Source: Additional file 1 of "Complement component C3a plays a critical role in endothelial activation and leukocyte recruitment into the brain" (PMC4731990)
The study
The authors inject lipopolysaccharide (LPS, a bacterial product) into a brain ventricle of anaesthetised adult mice to mimic local brain infection. They use wild-type mice and mice lacking complement components or receptors to test whether complement has a part in endothelial activation and leukocyte recruitment in the brain.

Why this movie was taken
It is the wild-type (C57BL/6J male) LPS recording, made 4 h after injection, in a set that also includes two complement-deficient genotypes. Intravital fluorescence microscopy through a craniotomy in the right parietal bone, dura removed, shows the pial vessels. Intravenous rhodamine 6G labels leukocytes (bright in this greyscale, single-panel view). The postcapillary venules chosen for observation were 30 to 70 µm in diameter. The authors' definitions: rolling, moving slower than erythrocytes; adherent, stationary for at least 30 s. No clock or scale bar is visible in the frames supplied; frame interval and playback speed are not stated.

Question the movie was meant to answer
How do leukocytes behave relative to the walls of brain venules in wild-type mice 4 h after LPS?

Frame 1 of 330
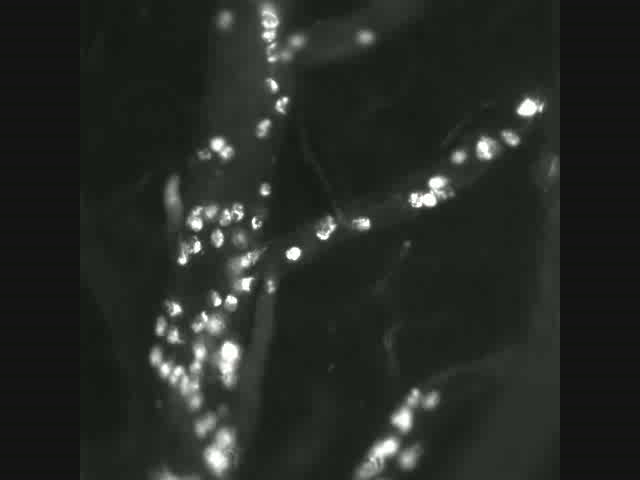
These are pial venules on the surface of a mouse brain, where a wide vessel is joined by a narrower side branch. Blood normally sweeps leukocytes past a quiet brain endothelium that displays few adhesion molecules, so few cells touch the wall. LPS in the ventricle is expected to change this: in other work, resident cells sense it through TLR4 and release cytokines, and endothelial cells then put up selectins, which catch leukocytes and let them roll, and integrin ligands such as ICAM-1 and VCAM-1, which hold them firmly. The study asks whether complement contributes to that activation; this wild-type animal shows the response with complement intact.

Four hours after LPS, the endothelium already appears activated. Rhodamine 6G-labelled leukocytes line one edge of the wide venule in single file, string along the side branch, and crowd into dozens around and beyond the junction. Many are sharply resolved, with dark interiors that are probably nuclei excluding a largely mitochondrial dye, so these cells are slow or stopped; fast free-flowing cells would blur. A slim neighbouring vessel is nearly bare, suggesting that capture is specific to certain vessel segments. One frame cannot separate rolling from adherent cells, or show whether any have left the vessel.

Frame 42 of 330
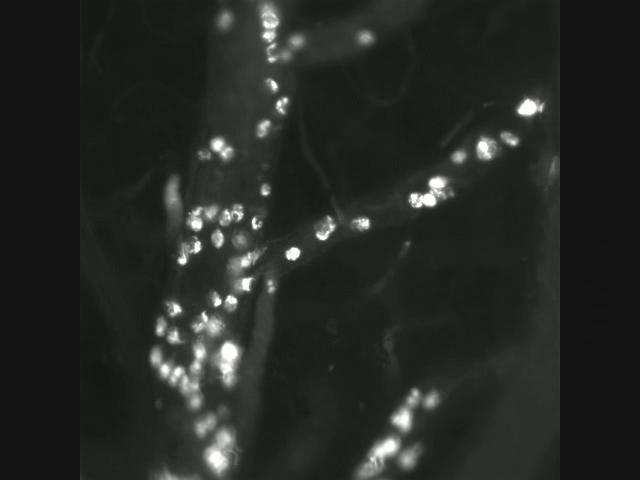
The leukocytes are being held in place: nearly every sharply outlined cell in the wide venule, the junction and the side branch keeps its position and its spacing from its neighbours throughout this interval. Rolling cells would have shifted along the wall, so this supports the stopped reading over the slow one for most of the population. Because the frame interval is unknown, the 30 s criterion for adherence cannot yet be applied.

Blood is flowing past them. Brief streaks run down the wide venule as well as between the fixed cells of the side branch, and one near frame 20 spans most of the visible venule above the junction in a single exposure. These leukocytes are therefore probably resisting shear rather than sitting in a stagnant vessel. Firm arrest of this kind usually depends on activated leukocyte integrins such as LFA-1, Mac-1 or VLA-4 gripping endothelial ICAM-1 and VCAM-1, though the movie does not show which bonds act here.

Late in the interval a faint body much smaller than a leukocyte lodges beside the lined edge, just upstream of an isolated attached cell. It may be a platelet, which rhodamine 6G can also label. No leukocyte clearly detaches, newly arrests or crosses the wall.

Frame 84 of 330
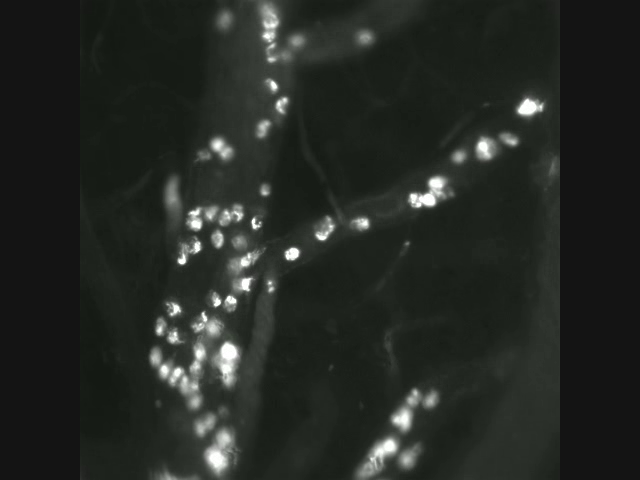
The activated venules keep their grip on the leukocytes. Almost every cell in the wide venule, the junction and the side branch holds its place among its neighbours, so arrest remains the dominant behaviour, with no steady rolling among these cells. Near frames 60 and 63 one labelled body crosses the wide venule as two streaks, the second starting about where the first ended. Blood is therefore running fast toward the crowded junction, and adhesion is holding against it.

The wall also holds something smaller, and only weakly. The faint body just upstream of the isolated edge leukocyte keeps its site until about frame 70, roughly ten exposures after it lodged, and is then gone. It could be a platelet or a cell fragment tethered by bonds too few to last.

Toward the end another small body lies against the dim leukocyte beside the small upstream cluster, making that cell look ragged and stretched. The cell's own sharpness rises and falls with that of attached cells on the opposite edge, so focus and this neighbour explain its changing outline better than spreading does. No leukocyte is clearly seen to cross the wall.

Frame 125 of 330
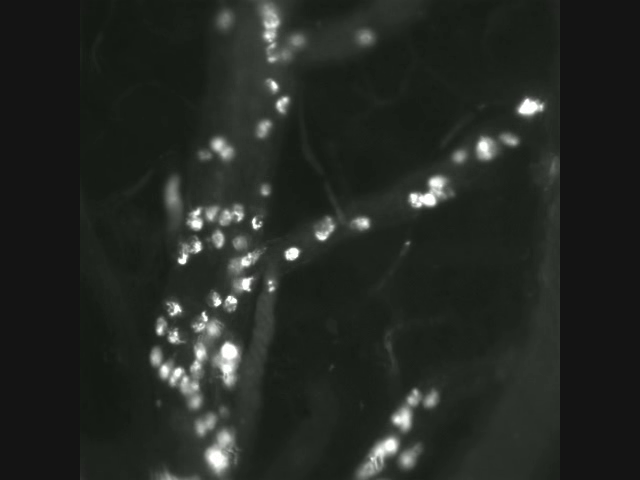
The arrested leukocytes keep their hold, with almost every cell in the wide venule, the junction and the side branch staying in place relative to its neighbours. No leukocyte clearly rolls, joins the wall or leaves it, so the adherent population is essentially unchanged over this interval.

Small bodies come and go where leukocytes stay. The one beside the dim leukocyte near the upstream cluster slips about half a leukocyte diameter downstream and is gone by frame 100. Another is held for about three exposures, near frames 93 to 100, just upstream of the isolated leukocyte on the lined edge, close to where the earlier one lodged. Both are much smaller than a leukocyte, so platelets or fragments are likelier than leukocytes, and their short stays suggest few or weak bonds.

Near the end a labelled body streaks down the lined edge in two successive exposures, weaving between the attached cells and on through the junction without displacing any of them. The leukocytes' bonds are therefore withstanding fast flow within about a cell's width of them.

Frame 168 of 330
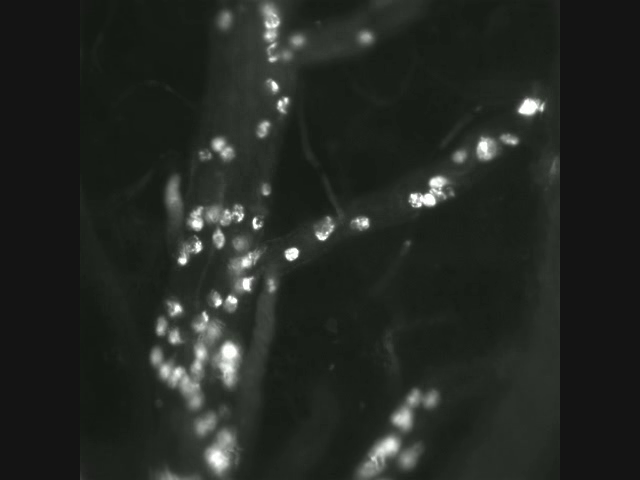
The endothelium keeps the same population of leukocytes arrested: the cells in the wide venule, the junction and the side branch stay at their sites, with no clear rolling, new arrest or detachment. Streaks still pass between them, including a curved one in the side branch near frame 150 and a long one down the middle of the wide venule near the end, so the adhesive bonds are holding under shear.

A third small body lodges beside the lined edge, just upstream of the same isolated leukocyte, and holds its site for about four exposures near frames 157 to 167. All three have been caught within about one leukocyte diameter of each other, so this patch of wall is probably favourable for capture. The attached leukocyte may slow or disturb the stream beside it, or the endothelium there may display more adhesion molecules; platelets can bind P-selectin on activated endothelium in other vessels. The movie cannot tell these apart.

The attached leukocytes show no lasting change of shape. In other inflamed venules arrested neutrophils polarise before they crawl, but nothing here shows that step, and no leukocyte visibly crosses the wall.

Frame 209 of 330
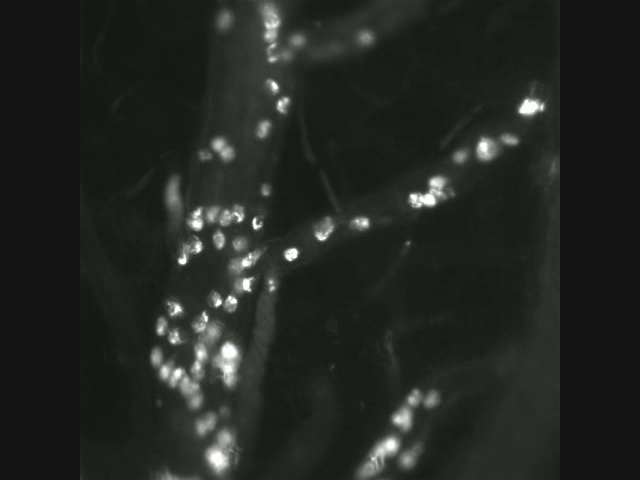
The arrested leukocytes are holding against fast flow close to the wall, and this interval gives the clearest evidence so far. Near frame 177 one labelled body passes along the lined edge of the wide venule, leaving a streak roughly twelve leukocyte diameters long that bends around the adherent cells. In the next exposure a streak continues from where it ended, through the crowded junction and onward, so this body was not caught by the wall; a rolling cell would not smear that far. The streak is narrower than a leukocyte, so it could be a platelet or a cell seen partly out of focus.

Its curved path suggests that attached cells protrude into the lumen and deflect the stream. Whether this slows perfusion depends on vessel size: in pial venules of malaria-infected mice, adherent cells were calculated to raise resistance mainly in vessels 20 to 40 µm wide and little at 40 to 50 µm (PMC3118350). The narrower side branch would probably be affected more than the wide venule.

The same leukocytes remain at their sites, with no clear arrest, detachment or crossing of the wall.

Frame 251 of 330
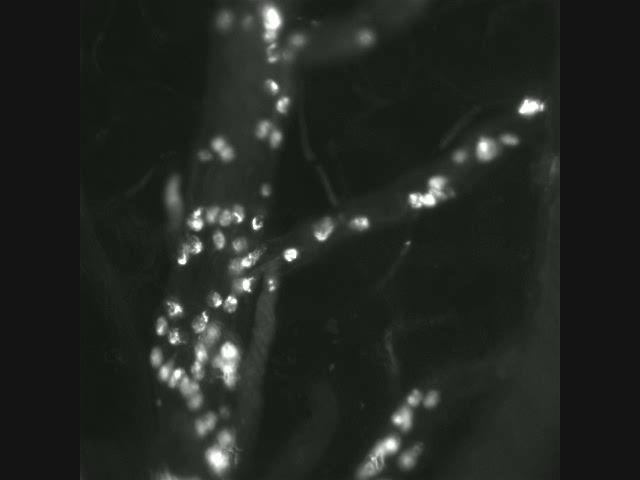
The inflamed endothelium is now slowing a fresh leukocyte, the first clear case of likely rolling in this movie. Near frame 230 it arrives as a blurred smear along the lined edge, above the upper tributary. In the next exposure it is compact beside the tributary's mouth, so its braking at the wall has been caught in the act. It then works along the edge between the attached leukocytes, moving unevenly by less than one to about three cell diameters per exposure, whereas a freely carried body nearby had smeared across about twelve. Such braking usually reflects short-lived bonds between endothelial P- or E-selectin and leukocyte PSGL-1, though α4 integrin on VCAM-1 can contribute in brain venules. By the end it lies beside an attached cell further toward the crowded junction; whether it is stopping or only passing cannot be judged yet.

A second bright leukocyte comes to rest against the topmost attached cells from about frame 243 and barely moves to the end, and a fainter one appears across the lumen, so capture continues. The established cells stay arrested, while curved streaks pass around them in the side branch.

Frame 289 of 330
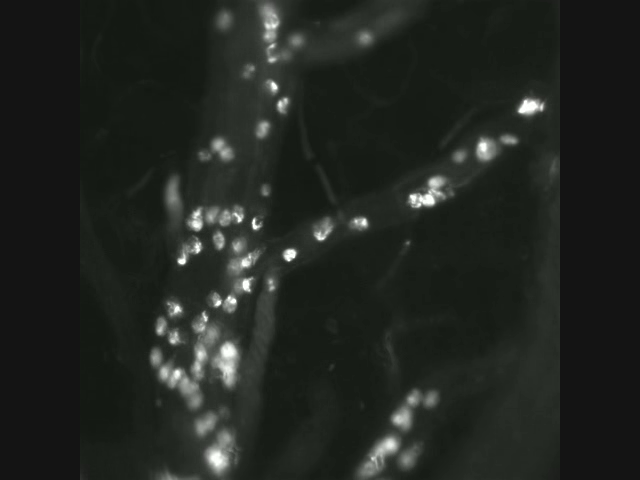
The endothelium slows two fresh leukocytes but keeps neither. The one already rolling on the lined edge was only passing its neighbour: it advances about five more cell diameters, about two per exposure, looking elongated once and then compact again, and reaches the entrance to the crowded junction near frame 263. By frame 267 it is gone.

The second bright leukocyte, paused against the topmost attached cells, slides past them and is then swept away. Near frame 263 a spot still marks its last position while a long tail trails downstream from it, as expected if its bonds gave way during that exposure. A broad streak then runs through the junction near frame 267, probably one or both released cells. Their bonds apparently broke faster than new ones formed, and neither reached firm arrest.

A third, fainter leukocyte gives better evidence of sustained rolling. Between the vessel edges it moves three to four diameters toward the junction over the whole interval, mostly about a quarter of a diameter per exposure, with a brief faster spell near frame 283. Such uneven progress fits selectin or α4-integrin bonds breaking and re-forming, and its position suggests contact with the upper or lower wall. The established cells stay arrested, and no wall crossing is clear.

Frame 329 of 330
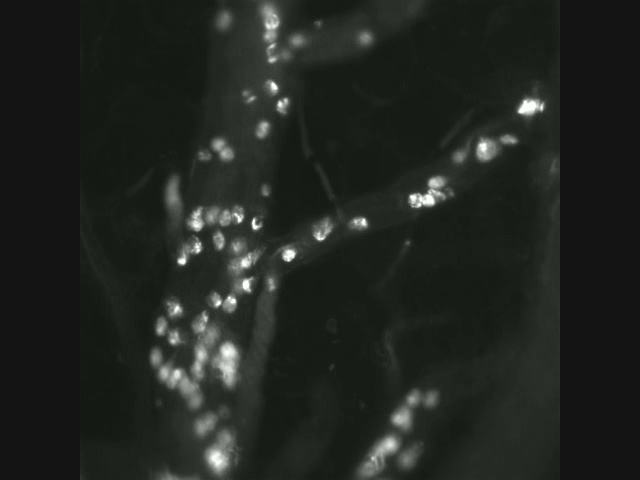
The activated endothelium is slowing one leukocyte further without clearly stopping it, the clearest rolling in this movie. The fainter cell in the wide venule advances about two cell diameters toward the junction, compared with three to four in the previous interval, and its steps shrink from about a quarter of a diameter per exposure to little more than a tenth. Its bright patches change pattern as it goes, as a tumbling cell's would. Selectin or α4-integrin bonds probably form at its leading side as others break behind, and slowing of this kind can precede integrin-mediated arrest; whether it will arrest is unknown.

Blood keeps moving around it. A long streak sweeps down the far edge of the wide venule near frame 300. In the side branch, one labelled body can be followed over three successive exposures from frame 320, bending around the attached cells on its way toward the junction. A small labelled body brightens in the upper tributary near frame 317 and stays in place to the end, possibly a caught platelet or small leukocyte.

The established leukocytes remain arrested. In this wild-type animal, firm adhesion dominates, rolling is occasional, and no cell visibly crosses the wall; complement's role requires the deficient genotypes.

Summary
Inflamed venules capture leukocytes in steps: in other systems, endothelial selectins and α4-integrin ligands support rolling, and activated leukocyte integrins then hold cells on ICAM-1 or VCAM-1. By frame 1, four hours after LPS, most of this capture had already happened. Rhodamine 6G-labelled leukocytes lined one edge of the wide venule, crowded its junction and dotted the side branch.

Nearly all the same cells were still there at frame 329, apart from very small shifts in the side branch. Streaks between them throughout, from about frame 20, show that blood kept flowing toward and through the junction, so adhesion was resisting shear. Small bodies, possibly platelets, lodged for three to ten exposures just upstream of one edge leukocyte and then left. Apparent shape changes of attached leukocytes were better explained by focus or passing bodies.

Slower passing leukocytes became evident late. One braked near frame 230, moved along the lined edge and was gone by frame 267. A second paused against the topmost attached cells and was swept off near frame 263. A fainter cell rolled toward the junction from about frame 243 to the end, slowing as it went. No leukocyte was seen to cross the wall.

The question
In this wild-type venule, leukocytes mostly adhere firmly, a few roll, and others probably pass in the stream. The movie answers this partly. Frames 1, 84, 168, 251 and 329 show the same dozens of cells at essentially the same sites, which is strong evidence of arrest. Frames 230–329 show likely rolling: about two cell diameters per exposure or less for the cell on the lined edge, and a tenth to a quarter for most steps of the faint one, against about twelve for freely carried bodies.

The 30 s adherence criterion cannot be checked. The movie holds only about 102 separate exposures, and streaks that join end to end suggest little gap between them. If the wide venule is at most 70 µm across, the record would reach 30 s only if flow near the wall were slower than about 0.5 mm/s. There is no saline control and recording begins after recruitment, so the movie cannot show that LPS caused the adhesion. In the companion recordings, a C3-deficient vessel holds only about three stationary cells and a C6-deficient one holds dozens. That would fit a role for C3 upstream of C6, but one vessel per genotype cannot establish it.

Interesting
1. Three leukocytes in the side branch nearest the junction creep toward it by roughly a fifth to a third of a cell diameter between frames 1 and 329, the nearest moving most. Cells further up the branch, cells in the junction and the surrounding tissue hardly shift in that direction, so tissue distortion is unlikely. They may be crawling through Mac-1, which supports neutrophil crawling in other venules (PMC5666844), or slipping under shear. Confidence is moderate for the movement, low for its cause. Longer tracking with Mac-1 or LFA-1 blockade would test this.

2. Adhesion is patchy: cells crowd the junction and one venule edge, while the slim neighbouring vessel stays nearly bare, and three small bodies were caught at almost one spot. Low or disturbed shear, uneven adhesion-molecule display, or an arteriolar identity for the bare vessel could explain this. The pattern is certain, the cause is not. Flow mapping with in vivo ICAM-1, VCAM-1 and P-selectin labelling would help.

3. Streaks curve around attached cells (frames 120–329), so adhesion may narrow the lumen and slow perfusion. In other pial venules the calculated effect was mainly in vessels 20–40 µm wide (PMC3118350), so the side branch is the likelier place. Confidence is moderate for deflection, low for impaired flow. Red-cell velocity could be measured before and after blocking adhesion.

